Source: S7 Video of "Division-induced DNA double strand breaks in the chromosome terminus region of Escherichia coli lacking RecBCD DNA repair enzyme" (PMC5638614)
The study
The authors use sequencing and live microscopy of Escherichia coli to study the chromosome terminus region in cells lacking RecB, part of the RecBCD enzyme that repairs DNA double-strand breaks.

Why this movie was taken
It is one of several time-lapse examples of the ftsKΔCTer recB double mutant, which also lacks the C-terminal part of the septum protein FtsK that moves DNA and activates chromosome dimer resolution. Cells grow on an M9 glucose agarose pad at 30°C. Green is yGFP-ParB, made constitutively; it binds a parS site and shows it as a focus. In this set the site is ydeV::parS, close to dif in the terminus (the caption of this movie does not repeat this). Magenta is probably the bright-field image (not stated). Single panel; one image every 10 min, 61 frames, about 10 h. Printed numbers are frame numbers, not times. Any arrows or symbols were added by the authors. Scale bar 2 µm.

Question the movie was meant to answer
How do growth, division and the terminus foci behave over time in cells lacking both RecB and FtsK translocation?

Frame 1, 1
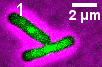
Two *E. coli* rods, each about 4 µm long, start the movie touching, and each reports where its chromosome terminus lies. yGFP-ParB loads around a parS site, probably ydeV::parS beside dif, and condenses into a focus, while unbound ParB gives the speckled haze through the cytoplasm. From other work, the terminus replicates last and MatP holds the sister copies at the division site. There FtsK, anchored in the septum, pumps DNA toward dif and activates XerCD, which resolves chromosome dimers, while RecBCD processes double-strand ends for repair or, failing that, degrades them. These cells lack both activities, so the movie tests whether trapped or broken termini are still separated, inherited and survived.

At this point both cells look intact and at different cell-cycle stages. The upper cell has one compact focus near midcell, consistent with one terminus or unseparated sisters. The lower cell carries a broader, brighter ParB signal at midcell, next to a notch in its outline that suggests constriction has begun. It is probably dividing over replicated termini that have not separated, although saturation could hide two foci. Neither cell is filamentous, and one frame cannot show whether either has a dimer or a break.

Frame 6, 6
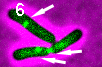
The lower cell has nearly or fully divided, and its sister termini have only now come apart. Over 50 min the notch deepened and the two halves lengthened to about 3 µm each and bent at their junction, while the yGFP-ParB signal stayed on the septum until the last 10 min. One focus now lies inside one daughter and another remains at the junction, so the broad signal seen earlier probably held at least two termini. The far daughter also brightens in a wider patch away from the junction, possibly a third copy that has not yet condensed into a focus. Late separation without FtsK pumping fits sisters still held by MatP, tangled or joined as a dimer, but the movie cannot distinguish these. The junction focus may belong to the far daughter, at its new pole, though its ownership is unresolved. The arrows mark it, the other daughter's focus and the upper cell's focus, but not the wider patch.

The upper cell grows only modestly, from about 4.2 to 4.6 µm, and keeps a single focus, which shifts across the cell width and, lately, off midcell toward the free pole. Its terminus is therefore mobile, with no visible duplication or loss.

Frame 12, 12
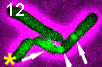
The upper cell has lost its detectable terminus locus without dividing. Its single focus holds off midcell at about three times the surrounding haze, then vanishes within one 10-min interval and stays absent for three frames, while the cytoplasmic ParB haze persists, so parS rather than the reporter is probably gone. In recB cells, broken DNA ends are slowly degraded by helicases and single-strand exonucleases (PMC5862497), which probably happened here, though the break itself is invisible. The cell lengthens only by about half a micrometre, while the far daughter of the lower pair gains about 1 µm.

The other daughter constricts at about clock 9 and bends sharply at the new septum on the outer side of its focus. The outer cell shows no focus from the time it is pinched off, while the inner one keeps a broad, bright signal after a transient dimming. One focus-less and one focus-bearing daughter is the pattern known in recB cells, where the closing septum breaks one terminus (PMC5862497), but both sister termini could also have stayed in the inner cell. The far daughter carries two foci. From about clock 7 the junction focus lies on its side of the pinch, at its new pole, and a second sits nearer midcell, so it either received two copies or separated replicated ones soon after birth.

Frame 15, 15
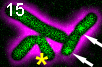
The lower lineage splits apart, and its inner cell loses its detectable terminus locus. The bright junction focus goes with the far daughter, confirming that it sits at that cell's new pole. The far daughter therefore still carries two foci, one polar and one nearer midcell; the polar one weakens by the end as the general haze falls too. They may be sister termini, or one could have been retained from the previous division.

The inner cell keeps an intense, broad ParB signal until, within one 10-min interval, it comes away from the far daughter, swings against the outer cell and shows only haze. Unusually intense, unseparated terminus foci are known in recB cells whose sister termini cannot part (PMC5862497). Because foci remain visible in the far daughter in the same frame, degradation or breakage of parS DNA probably explains the loss better than defocus. No new septum explains its timing: the pinch toward the far daughter had formed about 80 min before the loss, and that toward the outer cell about 50 min before. Either a break made earlier was eroded as far as parS, or a last strand of trapped DNA tore as the poles parted. The outer cell also lacks a clear focus, while the upper cell still has none and lengthens to about 5.5 µm without dividing.

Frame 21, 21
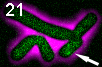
The far daughter divides unequally with respect to its terminus: the inner new cell keeps a parS focus, while the outer one loses its own as the two halves separate. A constriction forms between the two foci, with the midcell focus just on the outer side of it. Within the next 10 min that focus vanishes and the halves slip out of line, and the outer cell shows only ParB haze for five frames.

This is the third abrupt loss of a visible focus here, and the one most clearly tied to a fresh constriction. Probably the closing septum broke terminus DNA lying across it, and without RecBCD the ends were degraded rather than repaired. Loss in one daughter at division is the usual pattern in recB cells; it is attributed to the linear tail left by an unrepaired broken replication fork, which is cut at the septum (PMC5862497). The inner cell briefly shows two adjoining foci, so transfer of the outer locus across the septum, leaving both sisters in one cell, remains possible. It then keeps one, which stays compact until the last 10 min and is diffuse by the end.

The upper cell, still without a focus, elongates to about 6 µm against the new junction without dividing. The lower pair regain no stable focus and grow little.

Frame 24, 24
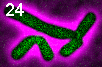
The inner cell at the junction loses its detectable terminus, so none of the five cells now shows a stable parS focus. Its already diffuse yGFP-ParB patch spreads and weakens over these 30 min until only slightly stronger haze remains in that end of the cell. The first blurring accompanied a bright-field change, so focus could have contributed. However, the background then brightens back to the level at which the focus was last sharp, and beyond, without the focus returning, and the haze persists, so defocus or loss of ParB is a poor explanation for the lasting loss. Nucleases other than RecBCD were probably eroding DNA around parS, gradually removing ParB's binding platform.

No constriction accompanies this loss, which follows the cell's separation from its outer sister by several frames. A septum cutting a dimer or tangled termini would leave broken ends in both daughters, so the same division could have cost each sister its locus at different times. A later, independent break is also possible.

No cell clearly elongates or divides, and the combined cell area is flat to within a few per cent; the slightly narrower outlines probably reflect the changed bright-field contrast. The apparent pause fits damaged chromosomes, but 30 min is too short to call it arrest.

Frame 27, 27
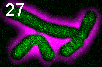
None of the five cells regains a terminus locus over these 30 min, which makes permanent loss of parS DNA more likely than a passing defocus or a brief release of ParB. yGFP-ParB still fills every cell as haze, which brightens slightly, so the cells have not lysed and the reporter remains, but it has no visible array to gather on. The short cell whose free end points toward the bent pair has slightly stronger haze in that end throughout. This is too broad and grainy to be a focus, and probably reflects uneven free or loosely DNA-bound ParB. Signal also builds gradually where the junction cells meet, to nearly twice that in the middle of the upright cell, as expected if their ends overlap or hold more ParB.

No cell starts a new constriction. The cell above the junction tips more upright and may extend slightly at its free pole, but the bright-field background changes again, making small size differences unreliable. Growth is therefore at best slow, consistent with chromosomes that cannot be repaired without RecBCD, although permanent arrest is not yet shown.

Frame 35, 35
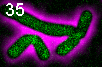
All five cells have probably stopped growing. Over these 80 min, longer than the 50 min in which the first daughters visibly lengthened, their combined area stays within about 4%, and they shift together without pushing apart. No cell constricts, and the notch beside the junction does not deepen. This makes arrest much more convincing than it was at clock 27.

No cell regains a clear parS focus, but yGFP-ParB is becoming unevenly spread. From about clock 32 the meeting point of the bent pair holds a patch twice as bright as the rest of the pair, in the same place in every frame, and the upright cell is brighter toward its free pole and the junction than in its middle. Overlapping cell ends or ParB gathering outside the nucleoid could explain these zones. Retained haze argues against lysis, but does not show that the cells are metabolically active.

RecBCD normally loads RecA at broken ends, starting repair and inducing SOS, which can produce filaments. In recB cells SOS therefore does not block division after a break (PMC5862497), so the arrest needs another cause; continuing DNA degradation could halt gene expression and growth. In a companion field of the same genotype, whose background flickers frame for frame with this one and so was probably imaged in the same run, one cell lengthens by at least 0.8 µm over a similar period. General pad failure or light damage is therefore a weaker explanation.

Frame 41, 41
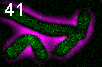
The cells remain arrested where they can be judged, and none clearly recovers its terminus locus. Over another 60 min no fully visible cell lengthens beyond the uncertainty of its outline, none constricts, and the angles at the bend and the junction hold. With the preceding interval, that makes about 140 min without convincing growth. The long upper cell's free pole has drifted to or past the image edge, so its length can no longer be checked. The apparent widening at the end coincides with a bright-field change and is not evidence of growth.

The bent pair keeps a yGFP-ParB-rich zone where the two cells meet. It stays in place in every frame, about half a micrometre across and now roughly 2.5 times the pair's haze, and so is nearly as compact as the earlier parS foci. ParB crowded into a DNA-poor cell end, or overlapping ends, would explain it; a retained parS cluster is less likely, because both cells had shown only haze there before, but it cannot be excluded. The upright cell likewise stays brighter toward its free pole and the junction than in its middle.

The haze weakens by about a third in all the cells, not only the upper one, and falls together with a companion field's, so an optical change explains it better than protein turnover. Retained haze still argues against lysis, without showing that the cells are viable.

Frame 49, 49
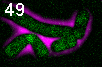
The visible cells stay arrested in growth and division, but late in this interval their packing changes. The short cell swings about the notched junction until it lies more nearly parallel to the long upper cell, and the bent pair closes up against that upper cell. No fully visible cell clearly lengthens or constricts, so growth is a poor explanation for the pushing, although the upper cell's free pole lies out of view. The agarose may have settled or dried locally, drawing the cells together and bending the weak contact between poles; the companion field from the same run does not repack, so a movement of the whole pad is less likely. The blunter look of the short cell may only reflect its rotation and the change in bright-field contrast.

No clear parS focus returns. yGFP-ParB stays enriched at the meeting point of the bent pair in every frame, two to three times the pair's haze, and the upright cell keeps about twice as much toward its free pole as in its middle. These lasting zones point to a stable uneven distribution of ParB, whatever holds it there. The haze dims and recovers along with the bright-field changes, so its weakening is mostly optical rather than reporter loss. The cells still retain cytoplasmic protein, which argues against lysis, but nothing shows chromosome recovery.

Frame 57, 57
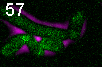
The cells remain arrested as far as they can be seen, but the short cell is rapidly repacked. Within about 30 min it slips away from the notched junction, opening a gap between its rounded end and the upright cell, and lodges between the long upper cell and the near arm of the bent pair. It settles a little further and then stays there. Growth would push gradually, and no fully visible cell clearly lengthens or constricts, so this abrupt shift better fits local settling or drying of the pad, as suggested at clock 49. The easy parting shows that the short and upright cells, sisters from the far daughter's division, had already finished dividing and were held only by weak polar contact.

No clear parS focus returns in any cell. With its lower end now free, the upright cell proves to hold about twice as much yGFP-ParB near each end as in its middle, so overlap with the short cell cannot explain that pattern. Exclusion of ParB from a central nucleoid is a possible cause. The fixed enrichment at the bend persists, while the grainy brightening where the short cell now meets the pair probably reflects crowded or overlapping cells. The persistent haze still argues against lysis. Outlines fade in the last frame as bright-field contrast falls, so that is not cell shrinkage.

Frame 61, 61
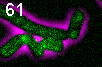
The movie ends with the cells arrested, none having clearly recovered its terminus locus. Over these last 40 min no fully visible cell grows, constricts or changes place, and the restored bright-field contrast returns full outlines, confirming that the fading at clock 57 was optical. The long upper cell's free pole is outside the image, so late growth there cannot be ruled out. The repacked short cell stays wedged in place, so that move was one brief episode.

The upright cell still holds two to three times more yGFP-ParB near each end than in its middle in every frame, in a broad zone toward the free pole and a more compact one toward the former junction. ParB may be excluded from a compacted central nucleoid or, conversely, bound to two DNA masses; without a DNA stain neither can be chosen. The bend enrichment persists at the same place too, and residual parS there is unlikely but not excluded.

Overall, two cells made five through three divisions, then all stopped after losing their foci. This fits septum-linked breakage and unrepaired degradation of the terminus. However, the upper cell lost its focus without dividing, so new septum closure cannot explain every loss; a break inherited from an earlier division, or made at a replication fork, is possible.

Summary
*E. coli* normally separates its sister termini before the septum closes, helped by FtsK pumping DNA toward dif, and RecBCD processes broken ends. In these cells lacking both activities, yGFP-ParB at *parS* shows the terminus being lost. The lower cell divides by about 50–60 min (clocks 6–7), its termini parting late; the far daughter then carries two foci, one at its new pole. The other daughter forms the bent pair: its outer cell lacks a focus from birth (about 90–100 min), and the inner cell loses its intense signal by 140 min (clock 15). The far daughter then divides. Its outer cell loses the locus near 160 min, and the inner cell's focus stays compact to about 190 min, then fades by 230 min (clock 24). The upper cell loses its focus near 90 min without dividing, yet lengthens from about 4 to roughly 6 µm. Afterwards five cells persist without clear growth, division or focus recovery to 600 min, apart from passive repacking near clocks 47–54, although the upper cell's free pole is out of view from about clock 35. ParB meanwhile settles into lasting zones at the bend and near both ends of the upright cell. Nuclease degradation after breakage is the likely cause of focus loss, but is inferred.

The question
The movie answers the question clearly for these two starting cells, but only partly for the genotype. Growth and division continue early, giving three divisions and five cells, then stop. Terminus foci persist near septa, separate late and disappear from every cell. Clocks 1–7 show late separation, 9–15 the first losses, 16–17 the loss as the far daughter's halves separate, 20–24 the gradual fading, and 24–61 the arrest. Two of the three divisions yield one focus-less and one focus-bearing daughter, as in *recB* cells (PMC5862497); the bent pair's inner cell and the upper cell lose their loci without a new septum. In populations of cells, about 30% of *recB*, 25% of ftsKΔCTer and 54% of double mutants lack this focus (PMC5862497), so both defects contribute, but this movie cannot assign single losses to either. In a companion field of the same genotype, apparently from the same run, one cell lengthened until about clock 40, which argues against pad or light stress causing the earlier arrest; that cell also stopped later.

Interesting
1. The upper cell elongates after losing its terminus but never visibly divides. A cell in the companion movie does the same, losing its focus mid-cycle and growing from about 3 to 4 µm. Existing proteins and the remaining chromosome could sustain growth until degradation spreads, or a division block could act; it is unlikely to be the SOS one, which needs RecBCD at double-strand ends (PMC5862497). I am fairly sure of the elongation, but unsure of the cause. Labelling loci at increasing distances from dif, plus an SOS reporter, would test this.

2. The far daughter's outer cell loses its focus abruptly, while the inner sister's stays compact about 30 min longer and then fades. One cut may leave ends that degrade at different rates, or two breaks may occur. Confidence is moderate, from one pair. Faster imaging with markers on both sides of dif and a septum label would help.

3. In the arrested upright cell, yGFP-ParB is enriched near both ends, suggestively from about clock 30 and clearly once its lower end is free (clocks 51–61). A compacted central nucleoid could exclude it, or two DNA masses could bind it. The pattern is clear, its meaning uncertain. An HU-mCherry nucleoid marker would distinguish them.

